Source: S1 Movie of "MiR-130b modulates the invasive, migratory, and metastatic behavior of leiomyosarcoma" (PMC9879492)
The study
The authors raise or lower the level of miR-130b in human leiomyosarcoma cells, a cancer of the smooth muscle lineage, and test what this does to cell shape, movement, invasion and tumour growth.

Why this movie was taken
It is the control of a pair of movies. It shows a cell of the SK-LMS-1 line (LMS1) stably transduced with a lentiviral vector expressing a non-target control shRNA; the label Z-SCR in the frames fits the scrambled control vector ZIP-SCR. The companion movie shows a cell in which endogenous miR-130b is inhibited. The vector also encodes GFP, but no fluorescence is shown: this is a single greyscale transmitted-light panel, which looks like DIC although the paper does not name the mode. Cells were plated in glass-bottom dishes and imaged every 7 min; the printed clock runs from 0 to 84 min over 13 frames. No scale bar is shown.

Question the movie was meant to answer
What shape does a control cell have, and does it move, and how, over the filming period?

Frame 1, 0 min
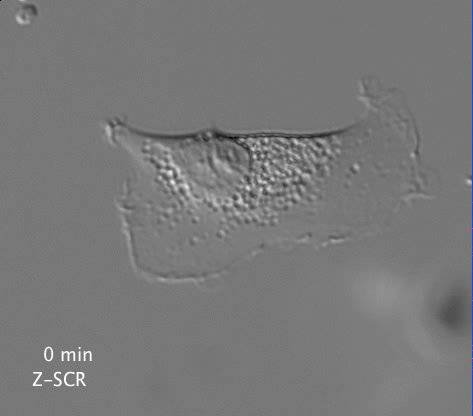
This leiomyosarcoma cell is crawling machinery spread on glass. In mesenchymal cells generally, Arp2/3-driven actin assembly pushes out a thin lamellipodium, integrin adhesions grip the substrate, and myosin II contracts the actin bundles to pull the nucleus and rear along. A microRNA such as miR-130b could tune this machinery by repressing the messages of its parts or regulators. Because this cell carries only the non-target shRNA, its endogenous miR-130b should be intact, so it sets the baseline shape and movement for the inhibited cell.

The cell is already well spread and asymmetric. A long, smooth edge, nearly straight along the cell body and curving only toward its ends, runs from a small knobbed corner to a broad lobe that reaches past the edge and carries a ruffled tip. This is what a contractile actin bundle under tension between two anchored ends would look like, though neither actin nor adhesions are labelled. The nucleus, with what is probably a nucleolus inside it, lies right against that edge, surrounded by densely packed granules that could be lipid droplets, lysosomes or other vesicles. On the opposite side and at both ends, the cytoplasm thins into a nearly organelle-free lamella whose margin has ridges that suggest ruffling.

This layout resembles a fan-shaped migrating cell, with the taut edge as rear and the broad lamella as front. One frame cannot show movement; a stationary spread cell with a non-adherent rear side could look the same.

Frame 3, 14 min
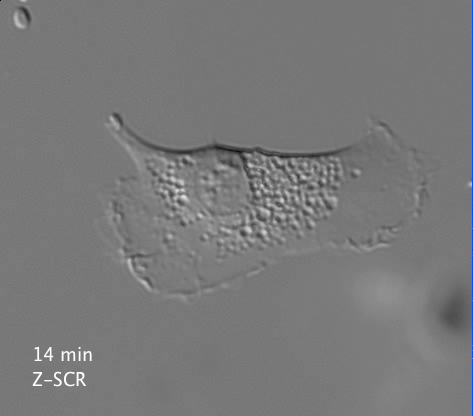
The cell is crawling: the broad lamella leads and the taut edge follows, which supports the fan-shaped migrating reading over a stationary spread cell, since the out-of-focus object nearby stays put. The two ends take turns. In the first 7 min the front pushes out a thin new sheet while the rear barely shifts; in the next 7 min the front slows and the rear moves in faster. Actin assembly probably extends the front first, then myosin II contraction hauls the body after it.

The rear corners behave differently. One holds its place and draws into a narrow tail with a knobbed tip, so its adhesion has probably not let go; the other pulls in during the second interval, when the rear catches up. The nucleus and granules travel forward with the rear, and scattered granules largely clear from the lamella. Ruffled protrusion now concentrates in two lobes flanking a quieter middle, so the leading edge has not settled on a single front.

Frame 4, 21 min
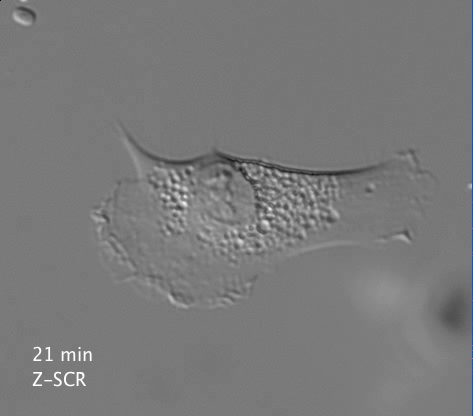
The cell is concentrating its protrusion in one of its two competing front lobes. The lobe on the tailed side pushes its ruffled margin outward and forward, while the opposite lobe narrows and loses most of its ruffles, keeping a small pointed fold at its forward corner. The quiet margin between them has become a smooth, inward-curving edge, probably under tension and no longer supported by pushing actin. Membrane tension or limited actin regulators could make the lobes compete, but neither is visible here.

The rear keeps moving in, roughly twice as far on the side away from the tail, where the corner has given way and slid forward. The tail's tip has hardly moved; its knob is no longer visible and the tail tapers finely, so its adhesion probably still holds while the body pulls away. The nucleus moves forward with the rear and stays close behind it, and granules remain excluded from the active lamella.

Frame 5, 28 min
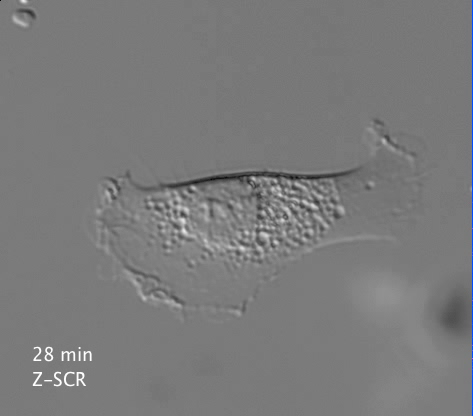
The cell has freed its tail, and the stalled rear corner has caught up. The long tapered tail has shrunk to a short spike, and the rear edge beside it has moved well forward while its other end has barely shifted, reversing the previous interval's asymmetry. Probably most of the tip's adhesion gave way under contractile and elastic tension. A very faint strand runs back from the rear edge into the area the tail has left and may be a retraction fibre, so a little attachment may persist; no separate fragment is visible to suggest a break. The nucleus advances with this edge, whereas the leading margin gains only a little, another episode of rear catch-up.

Protrusion has also been redistributed. A fresh ruffle forms beside the retracted tail, and the opposite lobe, which seemed to be losing the competition, pushes a ruffled flap rearward from its back corner while its forward fold disappears. Actin assembly may therefore be restarting there in a new direction. With active margins at both ends, the cell is not yet committed to one front.

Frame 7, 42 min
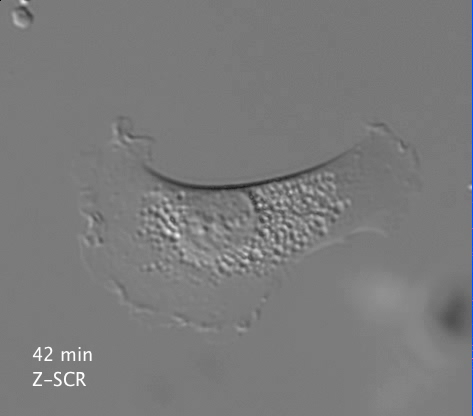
The cell is spreading at its formerly tailed end and no longer simply trailing that end behind. In the first 7 min that lobe pushes sideways and the front advances; in the next 7 min the front slows and the lobe surges rearward past the old corner, absorbing the short spike. Tail release probably freed this margin for renewed actin assembly, so a retracting rear corner has become a protrusive one.

The taut edge now curves deeply inward between two rearward-reaching lobes. Its middle creeps forward only modestly, while both of its ends shift rearward: the end beside the other lobe in both intervals, the end at the spreading corner mainly in the second. The curvature comes from ends and middle moving in opposite directions, and need not mean stronger contraction. The nucleus advances slightly and stays against this edge.

The other lobe keeps remodelling its ruffles but gains little ground, so its rearward flap has not become a new front. Folded ruffles at the main front also flatten, perhaps as the sheet adheres better. The cell is now gaining spread area, roughly 15% in 14 min, more than displacement.

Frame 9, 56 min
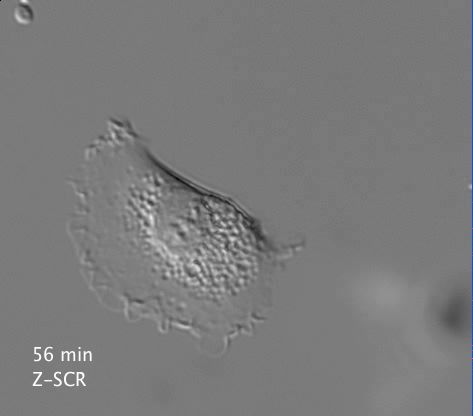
The cell has resolved its two-front conflict by collapsing the weaker lobe, the one opposite the formerly tailed end. In the first 7 min that lobe lost most of its ruffles and thinned to a faint, streaked sheet, and its retraction began: the rear corner drew in by roughly half a nuclear diameter, while faint strands, probably retraction fibres, still reached almost to the old outer margin. In the next 7 min the whole lobe pulled in, leaving only a short spike, probably another retraction fibre. Protrusion therefore faded before the main collapse, though whether it failed before the first retraction is not resolved. Adhesions probably gave way one after another under tension, releasing stored elastic as well as myosin-driven force.

The recoil swept the granules inward into a compact mass crowding the nucleus, which shifted toward the surviving lobe. The taut edge shortened, swung round and became wavy near the lost corner, as if tension there had slackened. The spread area gained earlier is gone.

The remaining front gains little ground but ruffles along most of its margin, with small rounded protrusions. In fibroblasts, tail retraction can trigger such ruffling; pressure-driven blebbing is an alternative. One front now faces one rear.

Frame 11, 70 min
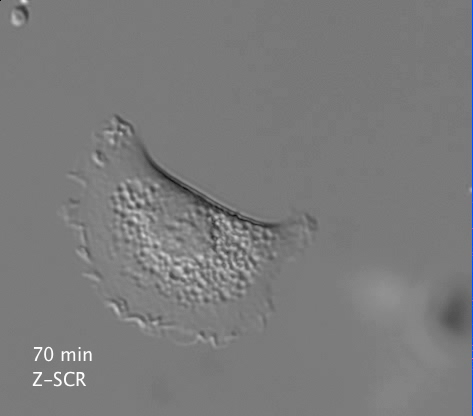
The cell is regrowing the corner it lost, so the single front facing a single rear did not last. At 63 min the leftover spike bears a small ruffled tuft; by 70 min it has widened into a thin triangular sheet. The spike was probably still adherent, giving actin assembly a foothold for re-spreading.

The rear edge, wavy after the recoil, smooths and lengthens into an inward curve ending at this new corner. Restored anchorage has probably put its contractile bundle back under tension. Its former bulge moves in slightly, but the nucleus hardly shifts and the main front gains almost no ground. The cell is re-establishing shape more than travelling.

Granules relax from their compact mass into a horseshoe around the nucleus, some moving toward the regrowing corner. The front's rounded protrusions mostly give way to thin ruffles, though one smooth, rounded lobe persists on the flank at 63 min. Blebbing is not excluded, because blebs that come and go between images 7 min apart would be missed. The formerly tailed corner ruffles vigorously at 63 min, then narrows. A round body near it could be a macropinosome or a folded ruffle.

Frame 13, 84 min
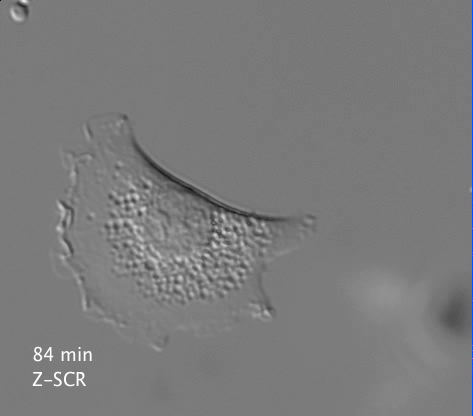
The cell is shifting its protrusion toward the flank on the formerly tailed side. By 77 min, scattered ruffles there have joined into longer ridges, and by 84 min this margin has advanced. The remainder of the old front, nearer the regrown corner, loses its ruffles and pulls in slightly. Local actin assembly has probably faded there.

A small pointed, ruffled corner remains on that quieter side. The margin between it and the regrown corner has curved inward, probably as tension pulls between two remaining adhesions. The regrown corner stops expanding and narrows, while the smooth rear edge lengthens along it. The formerly tailed corner flattens into a thin, blunt sheet. Its round body is no longer distinguishable, which does not settle its identity: a folded ruffle can flatten, and macropinosomes also become hard to follow within minutes of uptake through fusion and fission (PMC4472846).

The nucleus and granules shift only slightly, while the spread area rises by several percent. Early crawling has given way to repeated reshaping and turning: this control cell is fan-shaped and motile, but not persistently directional.

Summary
This leiomyosarcoma cell crawls by extending a thin, organelle-poor lamella, probably through actin assembly, and drawing in a taut rear edge, probably by myosin II contraction. Neither protein is labelled. From 0 to 14 min the front advanced first and the rear followed. By 21 min the two front lobes were competing while one rear corner trailed as a thin tail. The tail retracted by 28 min, and by 42 min the same end was spreading rearward, which left the cell with two opposing active lobes. By 49 min the weaker lobe had lost most of its ruffles and its rear corner was drawing in; by 56 min it had collapsed, throwing nucleus and granules toward the surviving lobe and taking about a quarter of the cell's 42-min spread area with it. A leftover spike regrew into a corner by 70 min, and the rear edge smoothed again. By 84 min protrusion had shifted to the flank on the formerly tailed side. Shape and direction thus appear to have depended on which margins protruded, which stayed attached and when attachments gave way.

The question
The movie answers this clearly for this one cell, but only partly for control cells in general. The cell is broad and fan-shaped, with a ruffling lamella opposite a smooth rear that is nearly straight at 0 min and curves inward at 42 and 84 min. It moves: nucleus and rear edge advance together from 0 to 42 min, mostly by 28 min, then the nucleus shifts sideways with the collapse (56 min) and hardly travels afterward. Its net nuclear displacement is a little under one nuclear diameter, well under the cell's initial length. It moves by stepwise protrusion, rear catch-up and turning, without a lasting direction. Without a scale bar, absolute speed is unknown, and the effect of miR-130b needs the companion movie and many cells.

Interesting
1. The losing lobe lost its ruffles and began to draw in during the same 7 min (by 49 min), then collapsed (by 56 min). Loss of actin assembly may weaken adhesions enough for tension to win. Fading clearly precedes the main collapse, but images 7 min apart cannot tell whether it preceded the first retraction. Image labelled actin and paxillin every few seconds, and locally switch Rac off with light to see whether collapse follows.

2. Lost corners became protrusive again: the opposite rear corner, which slid forward by 21 min, pushed out a flap by 28 min; the tailed end spread by 42 min; the spike regrew by 63–70 min. Remaining adhesions or a local fall in tension may favour actin assembly. The recurrence is visible; three cases in one cell cannot establish a rule. Sever a tail by laser while imaging Rac activity and adhesions.

3. The nucleus stays near the taut edge, and granules remain largely outside the lamella, even after recoil. The rear bundle may push the nucleus, while dense lamellar actin excludes organelles. The positions are visible, the mechanism is not. Cut the bundle, inhibit Arp2/3, and stain granules for lipid droplets and lysosomes.

